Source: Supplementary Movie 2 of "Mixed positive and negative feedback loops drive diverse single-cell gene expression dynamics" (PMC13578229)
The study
The authors combine a stochastic model of a mixed positive/negative feedback loop with single-cell time-lapse microscopy of alternative sigma factor circuits in the bacterium Bacillus subtilis, changing circuit parameters and following gene expression over time.

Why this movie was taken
It belongs to the tests on σB, the general stress response regulator. All four panels show the same rewired strain in a mother machine microfluidic device at 37 °C. The native upstream activators (rsbQP, rsbU) are deleted, and a constitutively active RsbP mutant is expressed from an IPTG-inducible promoter, so IPTG sets the input. IPTG is present from the start; the experiments used 0–10 µM, but the dose in each panel is not known here. Red: constitutive RFP (mCherry), used for segmentation. Green: PsigB-YFP, reporting σB activity; red and green together look orange to yellow. Printed panel labels are the authors' behaviour classes. Imaged every 10 min; the printed clock runs 0 to 100 h (about half the file's frames are distinct). Scale bar 1 µm.

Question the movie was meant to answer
How does σB reporter signal in individual cells behave over time, and does it differ between the four channels?

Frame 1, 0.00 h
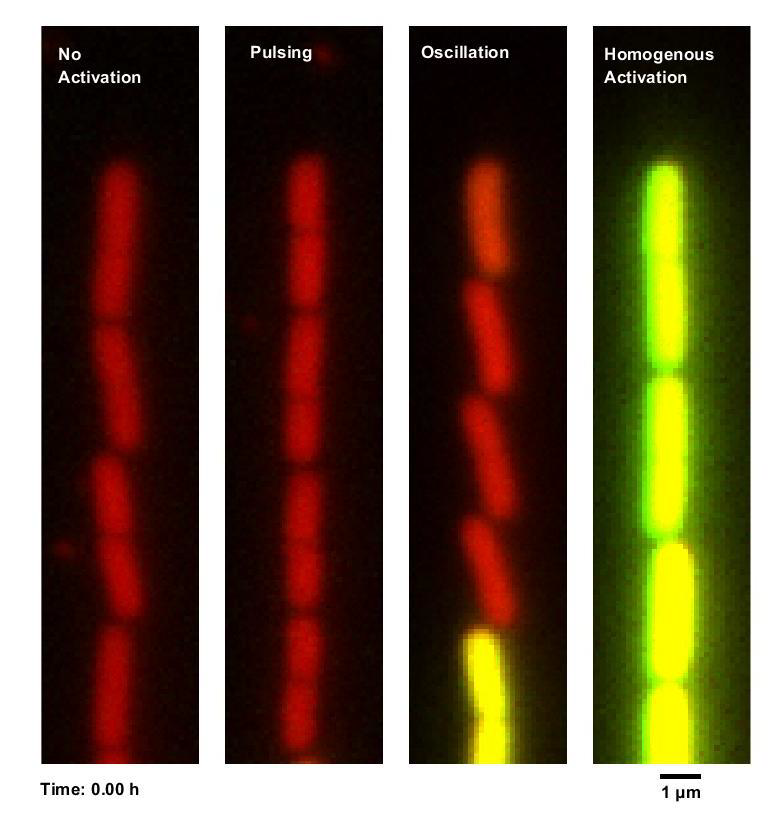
These *B. subtilis* cells carry a σB stress circuit whose input the experimenter controls. From other work, the anti-sigma factor RsbW normally holds σB inactive. A phosphatase such as RsbP dephosphorylates the anti-anti-sigma factor RsbV, which then binds RsbW and frees σB. σB transcribes its own operon, *rsbV-rsbW-sigB*, so activation makes both more σB (positive feedback) and more of its inhibitor (negative feedback). Here IPTG sets the level of constitutively active RsbP, and the movie asks whether steady input yields silence, pulses, rhythm or sustained activity. Each channel holds a file of probably related cells, with the mother cell presumably at the closed end, next to the empty stretch, and descendants pushed toward the opposite end.

The circuits already differ at time zero. Cells in the first two channels show mCherry with no evident PsigB-YFP, so σB is essentially off, and the pulsing channel cannot yet be told from the inactive one. In the oscillation channel, the presumed mother has modest YFP, three neighbours are low, and the cells nearest the exit are strongly on; since they share one medium, this probably reflects differing circuit states. Every cell in the last channel is strongly on, though display saturation hides differences between them. YFP is probably stable and lost mainly by growth dilution, so it also records recent activity.

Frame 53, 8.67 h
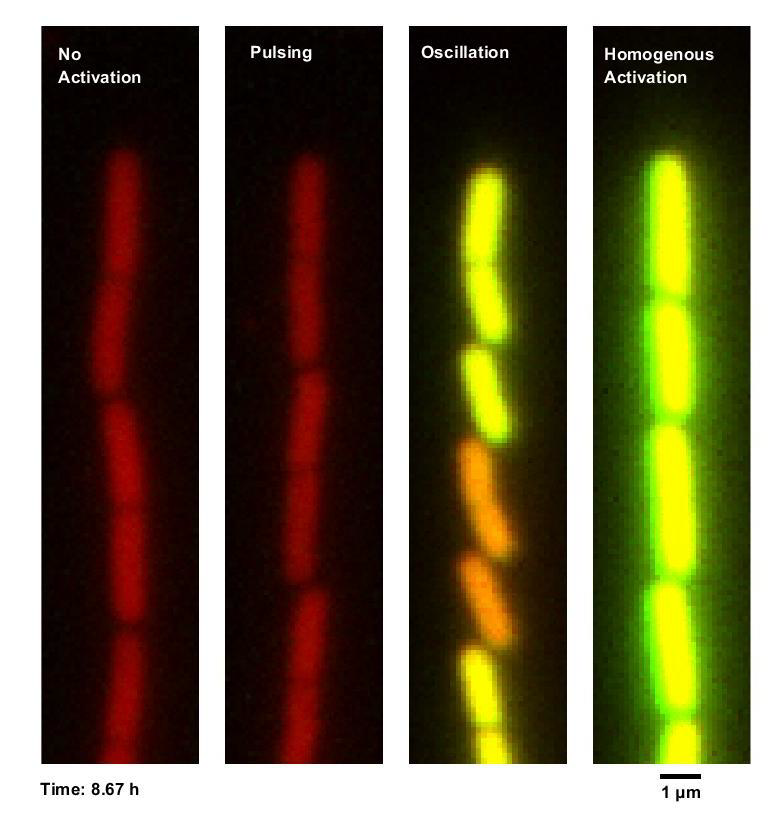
The oscillation-channel circuit switches σB on, lets it fall and switches it on again under presumably steady input. The presumed mother's PsigB-YFP is low at about 1.3 h, strong by 2.7 h, clearly weaker at 4.3–6 h, and high again by 7.3–8.7 h. Peaks are therefore roughly 5–6 h apart, though one repeat cannot establish a rhythm. The fast rise fits σB activating its own operon. The fall is probably accumulated RsbW recapturing σB while growth dilutes the YFP, so the reporter lags σB activity itself.

At 8.67 h the two cells at the closed end, probably sisters, match in brightness, while two cells farther along are intermediate between bright neighbours. This suggests that relatives inherit a similar circuit state, but the lineage as a whole is out of step.

The pulsing channel still shows no pulse and resembles the inactive one. The last channel's cells stay strongly on, although saturation could mask fluctuations.

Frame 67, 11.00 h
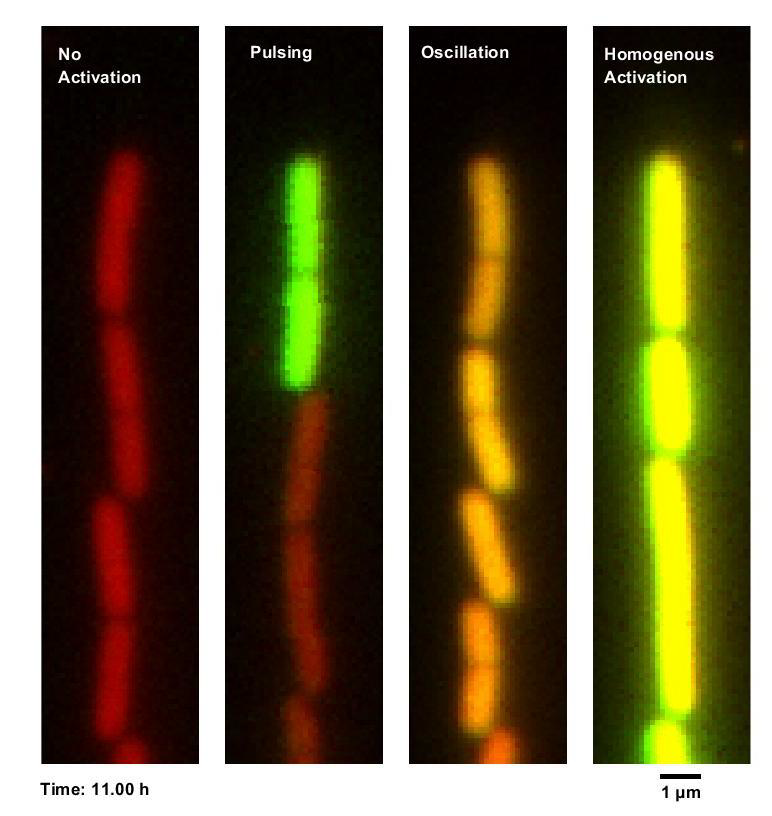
The pulsing circuit has fired. The mother stays dark in PsigB-YFP through 9.33 h, is faintly on by 10.00 h, and by 11.00 h two cells at the closed end are intensely bright. From their growth they are probably her newest daughters, which inherited a rising circuit. The neighbouring pair, probably descended from her previous sister, has only a faint signal, and the inactive channel remains dark. A shared IPTG surge therefore fits poorly. More likely, noise in free σB, RsbV or RsbW carried one cell past the threshold where σB's autoactivation outpaces capture by RsbW. Whether this is a transient pulse depends on its decay.

In the oscillation channel the mother holds strong YFP until about 10.3 h and only then begins to fall, losing roughly a third by 11.00 h. That loss is no faster than her lineage's growth would dilute a stable reporter, as expected if σB output has dropped. Neighbours now look more alike.

The last channel stays strongly on, though a weaker surrounding glow hints that YFP may be dipping behind the saturation.

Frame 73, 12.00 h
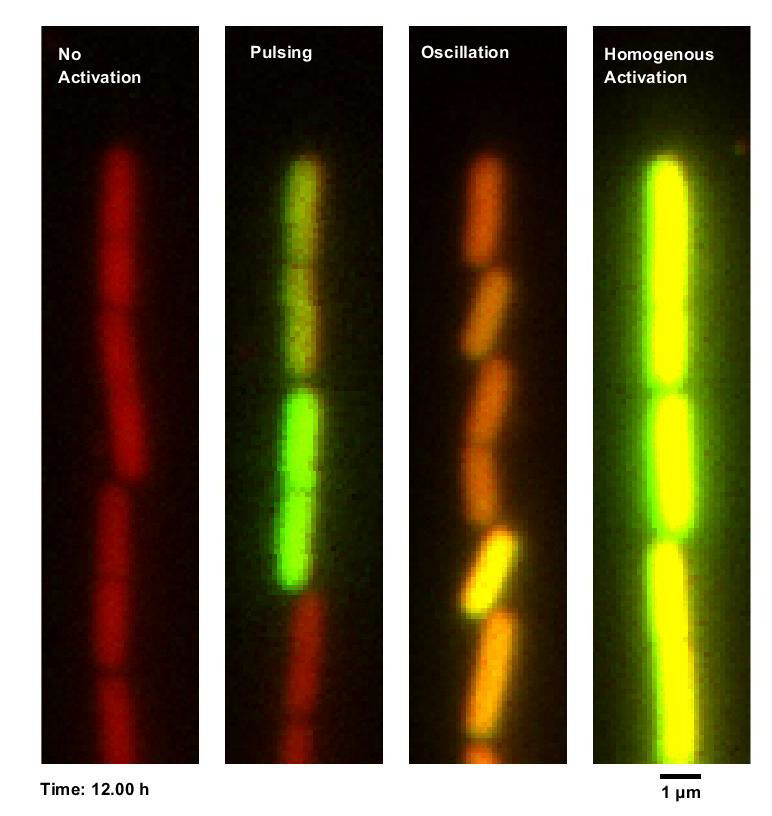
The first pulse is now proving transient, although only in one branch of the lineage. The mother's PsigB-YFP weakens by 11.33 h and is clearly lower by 11.67 h, while her probable sister stays intense as it divides. Both branches lengthen almost twofold, so equal growth dilution cannot explain the split; either the sister continued making YFP or display saturation hid her higher peak. RsbW recapturing σB sooner in the mother would explain her earlier fall.

The oscillation-channel circuits have drifted apart again. Four closed-end relatives keep fading, whereas the next cell brightens by 11.67 h and further by 12.00 h, ahead of its probable sister. It elongates slowly, but reduced dilution alone cannot raise YFP, so σB has probably switched back on there.

Strongly on cells in the last channel lengthen only about 1.2–1.35-fold, against roughly twofold for the inactive mother lineage, perhaps a cost of sustained σB output. Their renewed glow argues against the suspected dip being a lasting decline.

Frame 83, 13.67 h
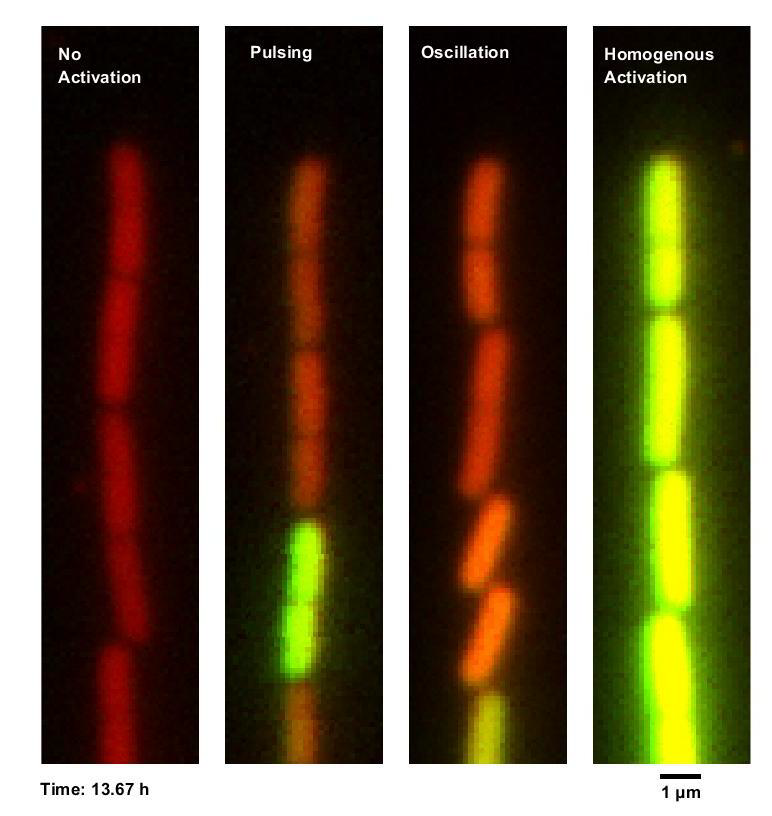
The pulsing circuit ends its first pulse and fires again in a single descendant. The probable sister branch, bright at 12.00 h, also loses PsigB-YFP by 12.67 h, so the pulse was transient in both branches; it simply fell later there. All closed-end relatives are then dim, yet by 13.33 h one of them is intense while the cells on either side stay low. By 13.67 h it is forming two equally bright daughters. Growth dilution can only lower YFP, so σB must have fired anew. Because its neighbours share the same medium and recent ancestry, noise in free σB, RsbV or RsbW probably triggered it.

In the oscillation channel, the mother's YFP bottoms out near 12.7–13 h and has barely begun to recover by 13.67 h, about 5–6 h after her last peak, so the rhythm remains unproven. Cells nearer the exit keep more YFP, showing persistent desynchrony.

The inactive lineage grows without YFP. The last channel's weaker glow suggests a modest dip, but σB output stays high in every cell.

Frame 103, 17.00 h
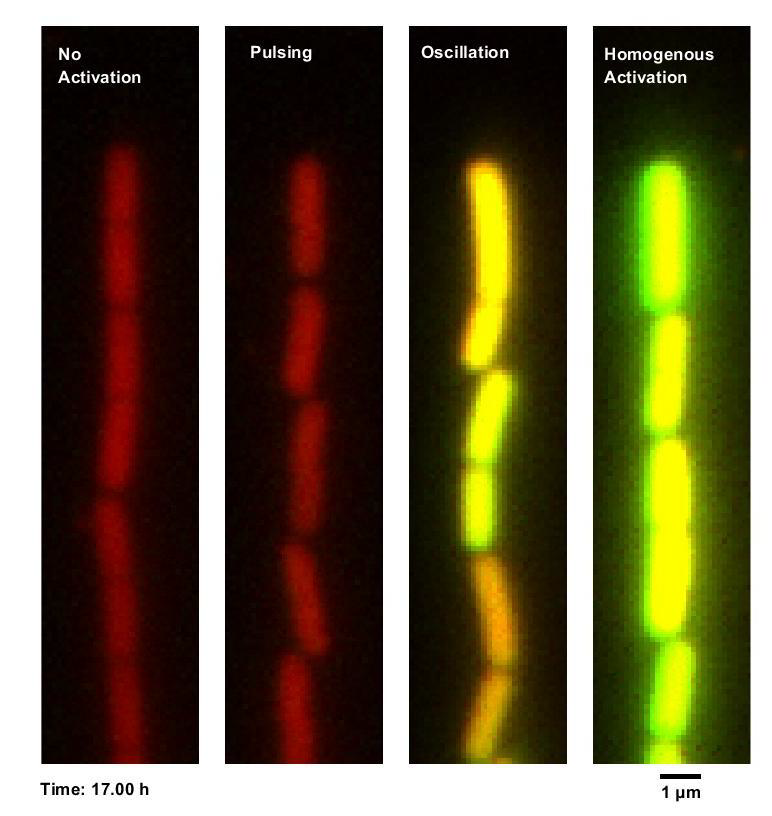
The oscillation circuit has turned σB on for a third observed time in the mother, strengthening the case for recurrent activation, though not for a strict period. Her PsigB-YFP begins rising by 14.00 h, is strong by 14.67 h and remains high at 17.00 h. The earlier two strong-signal onsets were about 5 h apart, and this one came about 7 h after the second, which suggests noise in when autoactivation overtakes RsbW. Her family also grows slowly while on, lengthening only about 1.6-fold from 15 to 17 h against about fourfold in the inactive lineage, so dilution is weak and helps hold the reporter up.

Her probable sister lags, staying low at 14.67 h, then divides. Its two daughters look similar until 16.00 h, but by 16.67 h only the one nearer the mother has surged and is splitting into an intense pair. Inheritance therefore synchronises relatives only briefly.

In the pulsing channel, the second pulse's bright pair is pushed toward the exit while still bright. Two other branches make smaller rises at 14.33–15.00 h despite growing, so σB briefly refires there too. The remaining cells then dim to near the inactive level by about 16 h. The inactive and strongly on lineages keep their states.

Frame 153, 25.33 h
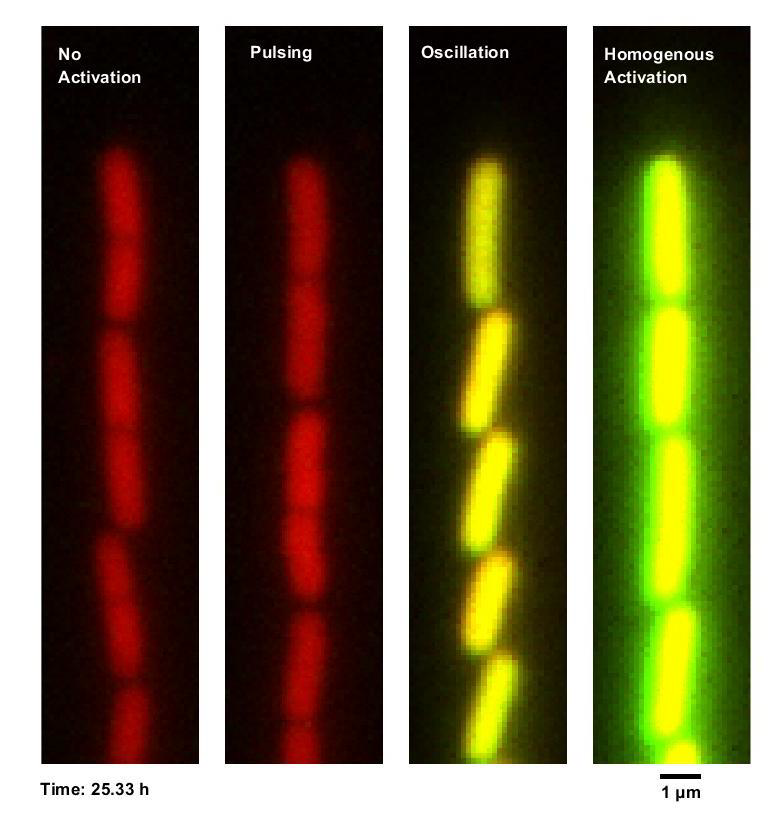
The oscillation circuit keeps cycling, with the mother making two further σB activations. Her PsigB-YFP fades from 17.00 h to a trough near 20.00 h, is strong again by 21.33 h, eases by 22.67 h, surges by 24.00 h and is weaker at 25.33 h (her mCherry also looks weaker, so that last dip is less certain). The slow first fall and quick recovery fit growth diluting YFP, then autoactivation escaping RsbW. Strong-signal onsets come about 7 h and then under 3 h apart, so activation recurs without a fixed period. Even the trough stays above the inactive lineage's signal, so either σB or residual reporter persists between peaks.

Close relatives briefly move together: the closed-end family is low at 20.00 h and high at 21.33 h, when cells nearer the exit are low.

The pulsing lineage shows no clear new pulse at the sampled times, so its firing appears sporadic. The inactive lineage stays off and the last channel stays strongly on.

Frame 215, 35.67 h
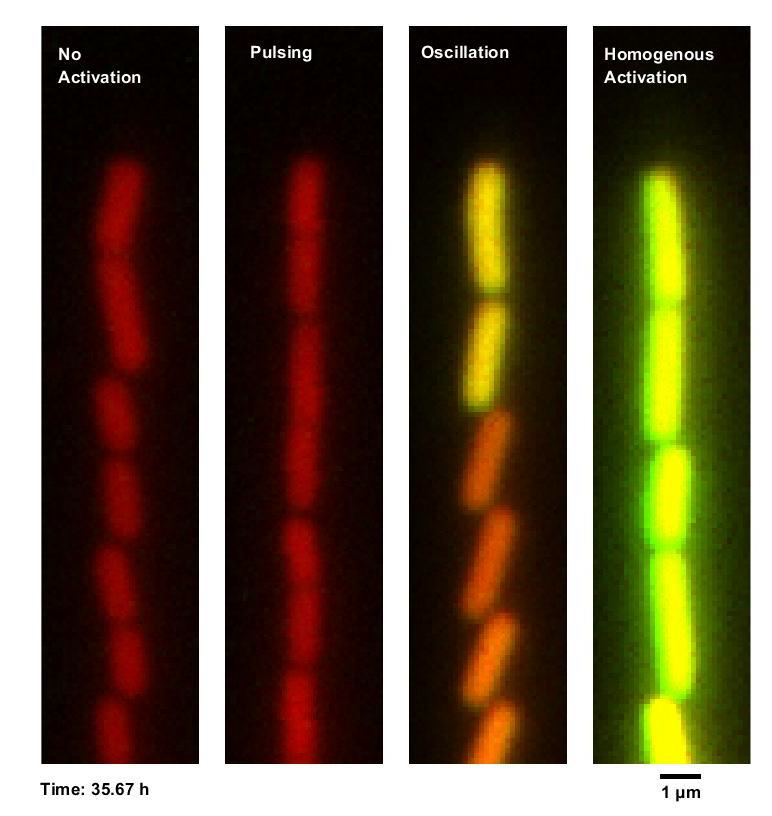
The oscillation circuit keeps switching, and its rises differ in speed and size. The mother's PsigB-YFP falls clearly by 27.00 h, confirming that the uncertain dip at 25.33 h was real. It then climbs slowly, is only intermediate at 28.67 h, and reaches a full peak at 29.0–30.0 h before draining to a deep low near 33.3 h. The next rise pauses at an intermediate level around 34.3 h and peaks lower, near 35.3–35.7 h. Such slow or stepped rises would fit σB autoactivation and RsbW capture staying nearly balanced for a while before one wins.

Relatives fire independently. At 27.00 h one cell farther down the file is intense among dim neighbours; at 28.67 h a newly divided pair outshines the mother; and by 35.67 h the two closed-end cells are high while the next four are low. The probable sisters thus still share circuit state briefly, despite a common medium.

The pulsing lineage stays dark and the inactive lineage stays off. The last channel's YFP glow is strongest at about 30–32 h and weaker at 35.67 h, but its cells never switch off.

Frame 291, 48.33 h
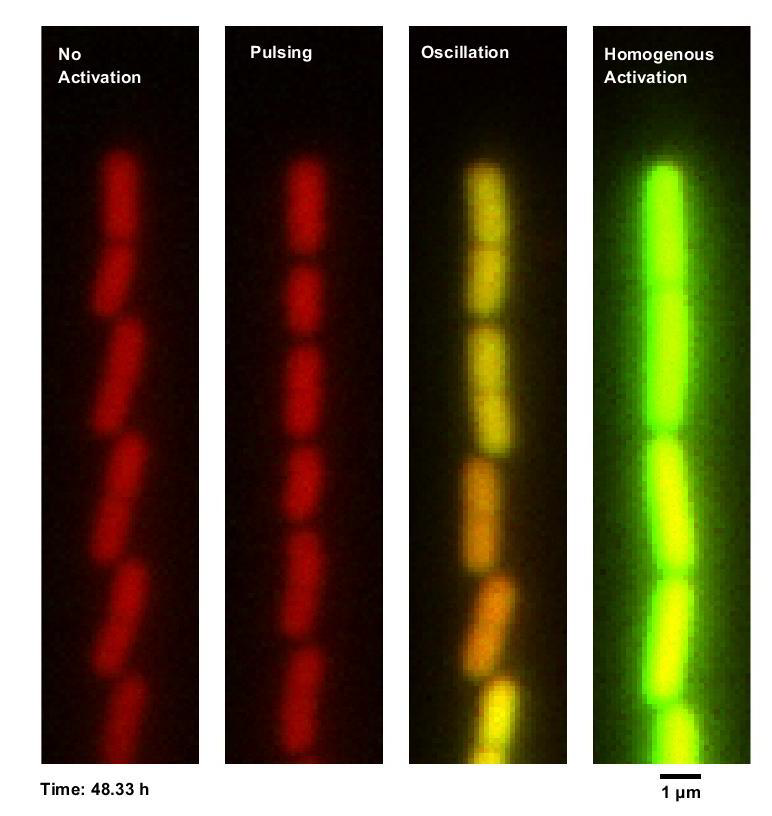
The pulsing circuit fires again after a long quiet stretch. PsigB-YFP is absent at 38.00 h but clear by 40.00 h in the closed-end cells only, with dark neighbours. By 42.00 h moderate YFP extends down the file, probably because the pulsing cells' descendants displaced older relatives. The mother's signal falls about as fast as her lineage grows, is faint by 44.00 h and is gone by 48.33 h, as expected if σB has been recaptured and growth dilutes a stable reporter.

In the oscillation channel, the mother is low at 38.00 h, high at 40.00 h, near the inactive level at 44.00 h, strongly on at 46.00 h and partly faded at 48.33 h. The deep trough shows that substantial YFP need not persist between peaks. At 46.00 h only she and her neighbour, probably her sister, are strong. The mother's progeny fade by 47.67 h while the neighbour's branch stays intense on its way to the exit, so the four closed-end cells that match at 48.33 h probably all descend from the mother.

The inactive lineage stays off. In the last channel YFP remains high while mCherry weakens from about 41 h. Competition between σB and the housekeeping sigma factor for RNA polymerase is one guess, but the cells also elongate somewhat faster, so stronger dilution could explain it.

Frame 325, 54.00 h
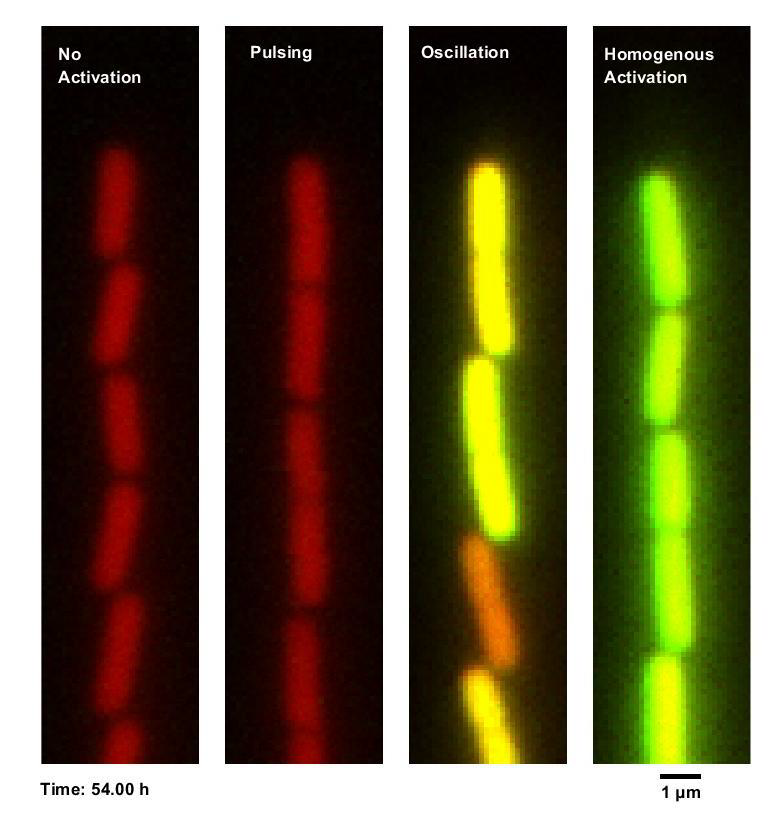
The oscillation circuit fires twice in quick succession in the mother, and her relatives again slip out of phase. The closed-end cells matched in PsigB-YFP at 48.33 h, but by 49.33 h she and her neighbour, probably her sister, are lower while the cells just beyond are intense. Those cells are probably among the four that matched, so relatives can separate within about an hour; dilution can only lower YFP, so σB fired anew there. The mother surges to a brief peak at 50.00–50.33 h, sags to an intermediate level by 51.00 h and is strongly on again by 52.00 h. RsbW probably caught σB before it had fully drained, and autoactivation escaped again.

Her YFP then stays high through 54.00 h while the closed-end cells lengthen only slowly, about 1.6-fold from 52.00 to 53.67 h, when the inactive lineage more than triples. Weak dilution helps hold the signal, but some reporter synthesis must continue unless saturation hides an early decline. A dim cell beside this bright family shows that synchrony is local.

The pulsing lineage has returned to quiet, with no new pulse seen, and the inactive lineage stays off. In the last channel YFP dips by 54.00 h, but every cell remains on.

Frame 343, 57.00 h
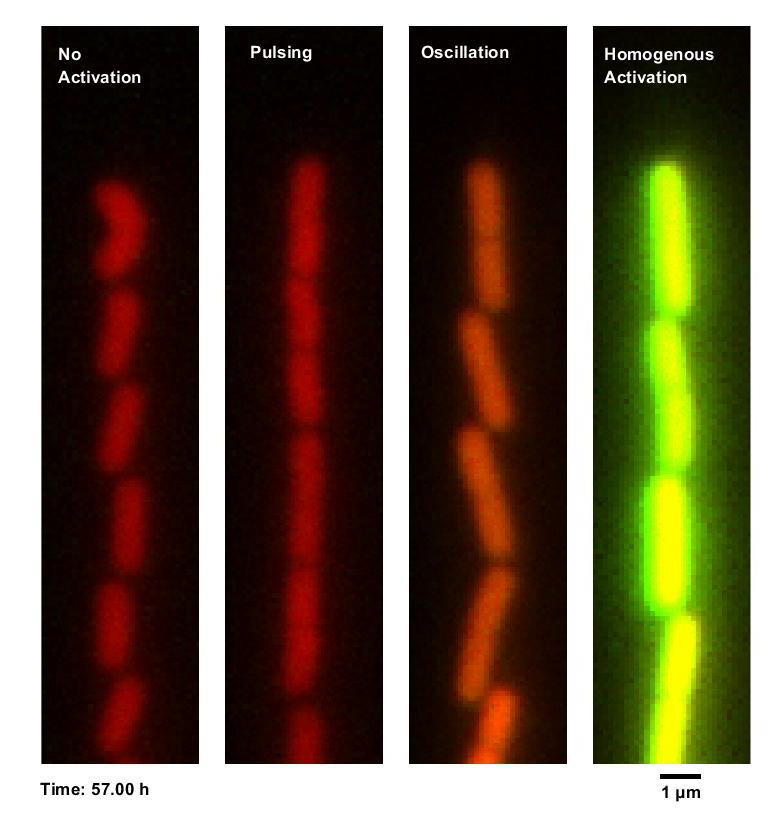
The oscillation circuit shuts σB off in the whole closed-end family, and the reporter drains away over about two generations. The mother's PsigB-YFP is strong at 54.00 h, clearly weaker by 55.00 h, modest at 56.00 h and low by 56.67–57.00 h. She divides about twice and is forming another septum, so growth alone would cut a stable reporter about fourfold. The gradual fade therefore fits σB recaptured by RsbW with little new YFP made. The adjoining branch holds its YFP slightly longer before joining the decline; this family fades almost together but remains above the inactive lineage's signal.

The last channel's dip at 54.00 h reverses by 54.67 h, so σB output stays high. mCherry then recovers there while YFP remains strong, weakening the polymerase-competition explanation for its earlier loss.

The inactive mother bends sharply, probably under mechanical confinement, without YFP, as expected with *rsbU* deleted. The pulsing lineage stays quiet.

